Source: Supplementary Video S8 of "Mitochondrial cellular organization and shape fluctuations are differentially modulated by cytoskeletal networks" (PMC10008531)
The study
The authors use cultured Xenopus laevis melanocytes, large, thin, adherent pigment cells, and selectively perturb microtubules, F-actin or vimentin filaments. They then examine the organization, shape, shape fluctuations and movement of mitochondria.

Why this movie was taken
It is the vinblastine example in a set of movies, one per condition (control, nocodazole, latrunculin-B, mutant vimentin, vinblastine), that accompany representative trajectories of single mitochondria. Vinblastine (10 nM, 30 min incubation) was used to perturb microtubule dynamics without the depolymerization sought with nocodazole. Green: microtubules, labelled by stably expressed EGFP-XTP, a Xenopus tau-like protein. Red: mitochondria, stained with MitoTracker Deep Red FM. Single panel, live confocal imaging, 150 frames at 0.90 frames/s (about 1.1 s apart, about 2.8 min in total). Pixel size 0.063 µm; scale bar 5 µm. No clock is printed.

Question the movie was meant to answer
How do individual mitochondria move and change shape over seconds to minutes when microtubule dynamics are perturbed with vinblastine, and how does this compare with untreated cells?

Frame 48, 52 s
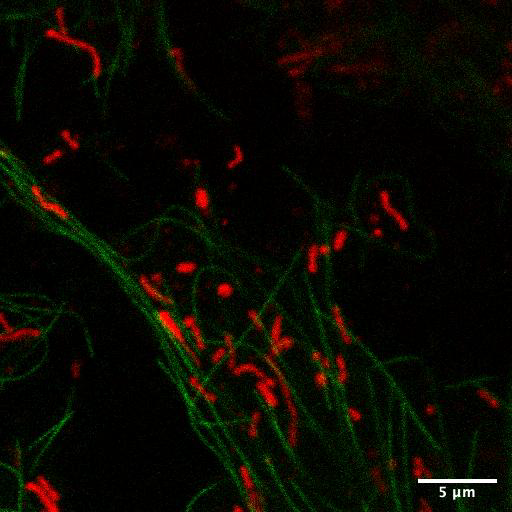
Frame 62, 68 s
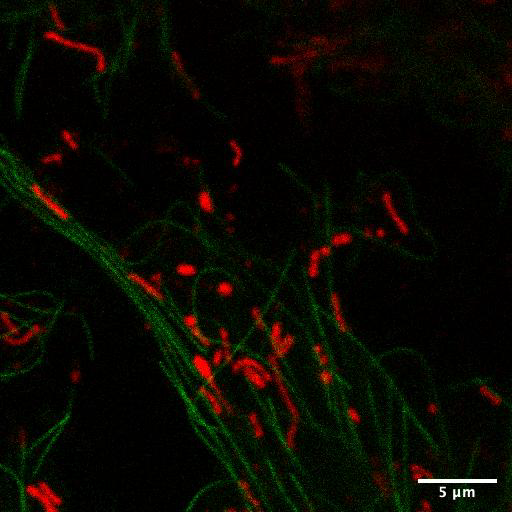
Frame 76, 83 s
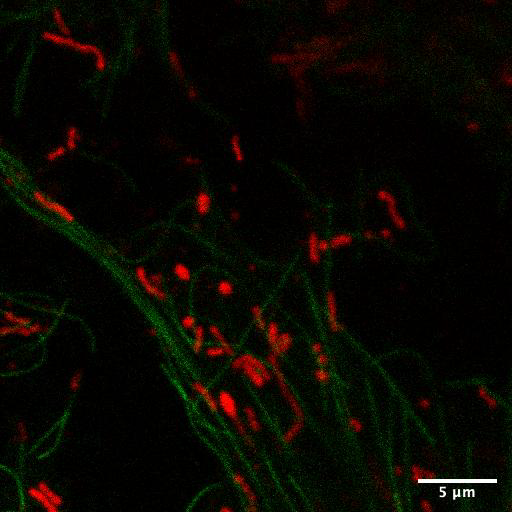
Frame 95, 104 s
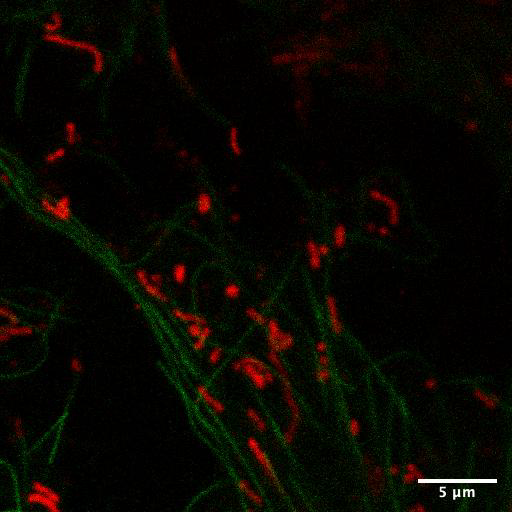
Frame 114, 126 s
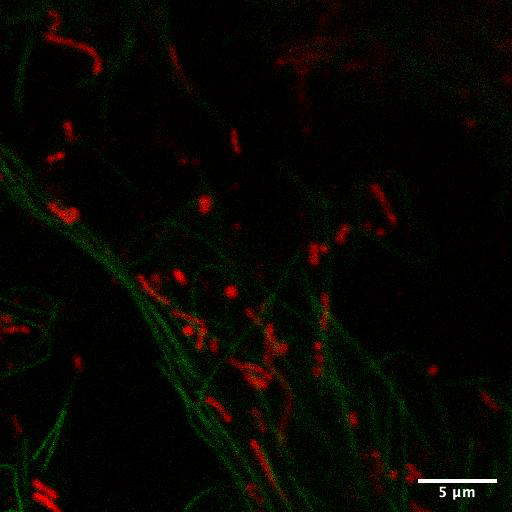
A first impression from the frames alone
Bent rod straightens as a microtubule tip seems to reach it. Seen: until about 76 s the rod is bent and changes shape while the visible end of the faint microtubule lies short of it. From about 83-94 s the rod becomes straight, shifts slightly toward the filament and lies in line with its tip. It stays almost straight to the end. Inference: a slowly extending or sliding microtubule, even under vinblastine, may capture the rod, hold it under tension and suppress its bending. That would link tip growth directly to loss of shape fluctuations. The notes mention the apparent extension but not the simultaneous change in the rod.

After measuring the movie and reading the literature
Bent mitochondrion straightens before meeting a microtubule end
In the one event seen, a short bent mitochondrion straightened about 12 seconds before it moved up to the end of a microtubule, so the microtubule's arrival is unlikely to be what straightened it.

The test that matters came out against the idea: in the one event available (1 rod, 1 contact, 1 movie), straightening precedes the arrival of the microtubule tip. Tests with a tip label, z-stacks or many contacts cannot be run.

In a vinblastine-treated melanocyte, a 1.5 um mitochondrion lies beyond the end of an isolated green filament. It is arched for the first minute, with mean curvature -1.02 per um. It then opens, and half of the straightening is reached at frame 66, while half of the gap closes only at frame 77. The lag is 11 frames, about 12 s, with a 95% range of 9-13 from measurement scatter. Near frames 68-73 the rod, already largely straight, is still about 1.4 um from the tip. Afterwards it travels about 0.9 um, at 50-90 nm/s, to the filament end. The filament end shifts only about 0.35 um, partly as the rod arrives, and this estimate suffers from bleaching, drift and red crosstalk. Mainly, the mitochondrion came to the microtubule.

The taut-tether idea fails elsewhere too. In the last frames the rod slips back 0.4 um and stays straight. Its bending while docked is as quiet as that of other straight rods in the same frames, 0.08 against 0.07-0.11 in four rods. The fall from 0.35 to 0.13 in its own scatter therefore shows the change from bent to straight, not an effect of contact. Its long axis grows 7%, about what unbending gives; a slight stretch is not excluded.

Straightening is not tied to arriving tips. A second mitochondrion in the movie straightens and re-bends inside a microtubule loop. The same criterion flagged 2 of 22 control, 3 of 27 nocodazole and 1 of 21 vimentin-mutant tracks; the control hits are unclear, and these are not rates. The paper reports that straight rods are common under vinblastine (Fig. 2).

The best reading is an ordinary unbending followed by a short run or drift. What pulled the rod is untested. Against a simple answer, curvature and gap fall together in frames 53-73 (r=0.87), and a weak green haze, about 5% of filament peak, fills the gap beforehand. A dim track or tether could be there; so could cell-edge cytoplasm or compression, since the haze ends at a block edge.

The source paper does not show this event in the text read or in Figs 2-4 and S9; the S9 example from this movie is the other mitochondrion. Nearest is PMC4538849, where growing tips carry and deform mitochondria. Little is left as new.

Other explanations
1. Tip grows to the rod, captures it and holds it taut: about 5%. For: straight period overlaps apposition; small tip advance near f74-90. Against: 12 s wrong order, straight after slipping back, near-50 degree kink, no damping beyond other straight rods.
2. A dim or out-of-focus microtubule, or an actin edge, already links tip and rod and acts as a track or tether: about 35%, compatible with the best explanation. For: green excess in the gap before contact, 3.57 against 1.33 +/- 0.19, about 5% of filament peak in f1-10, fading with the filament. Against: broad haze, not a line, ending at a compression-block edge x=240. If true, a link to an unseen tip could precede the visible contact, so the timing test rules out only the visible tip.
3. Focus change producing the apparent tip advance: about 15%; does not explain the rod's movement.
4. Bleaching or phototoxicity stiffening everything: about 5%; median late/early curvature SD over 15 tracks is 1.0.

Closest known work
PMC4538849 (opened in passages): nearest. Mitochondria move with EB1-labelled growing tips in live U2OS cells with extension, deformation and reorientation, needing Cenp-F. Same: microtubule end and mitochondrial shape change. Differs: there a growing tip carries the mitochondrion; here the rod goes to a nearly stationary end after straightening. Left as new: only this one apposition under vinblastine.
PMC7090928 (opened in passages): growing and shrinking tips bear about 0.5 and 5 pN on attached cargo in vitro; no mitochondria.
PMC6013701 (opened in passages): rod-like mitochondria in the same melanophores shorten in retrograde runs; no tip contact.
PMC10008531 (source, opened): curvature fluctuations coupled to microtubules.

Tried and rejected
First tip finder jumped onto red crosstalk from f79; replaced by a corrected profile with bootstrap. Pooled green for a hidden filament: haze only. Strict tracker found too few tracks in other movies; relaxed; a wrong pixel size for the nocodazole movie in checks was corrected in a check. The idea that docking damps bending was tested against other straight rods and dropped. Not possible here: EB1 or tubulin label, z-stack, many contacts.

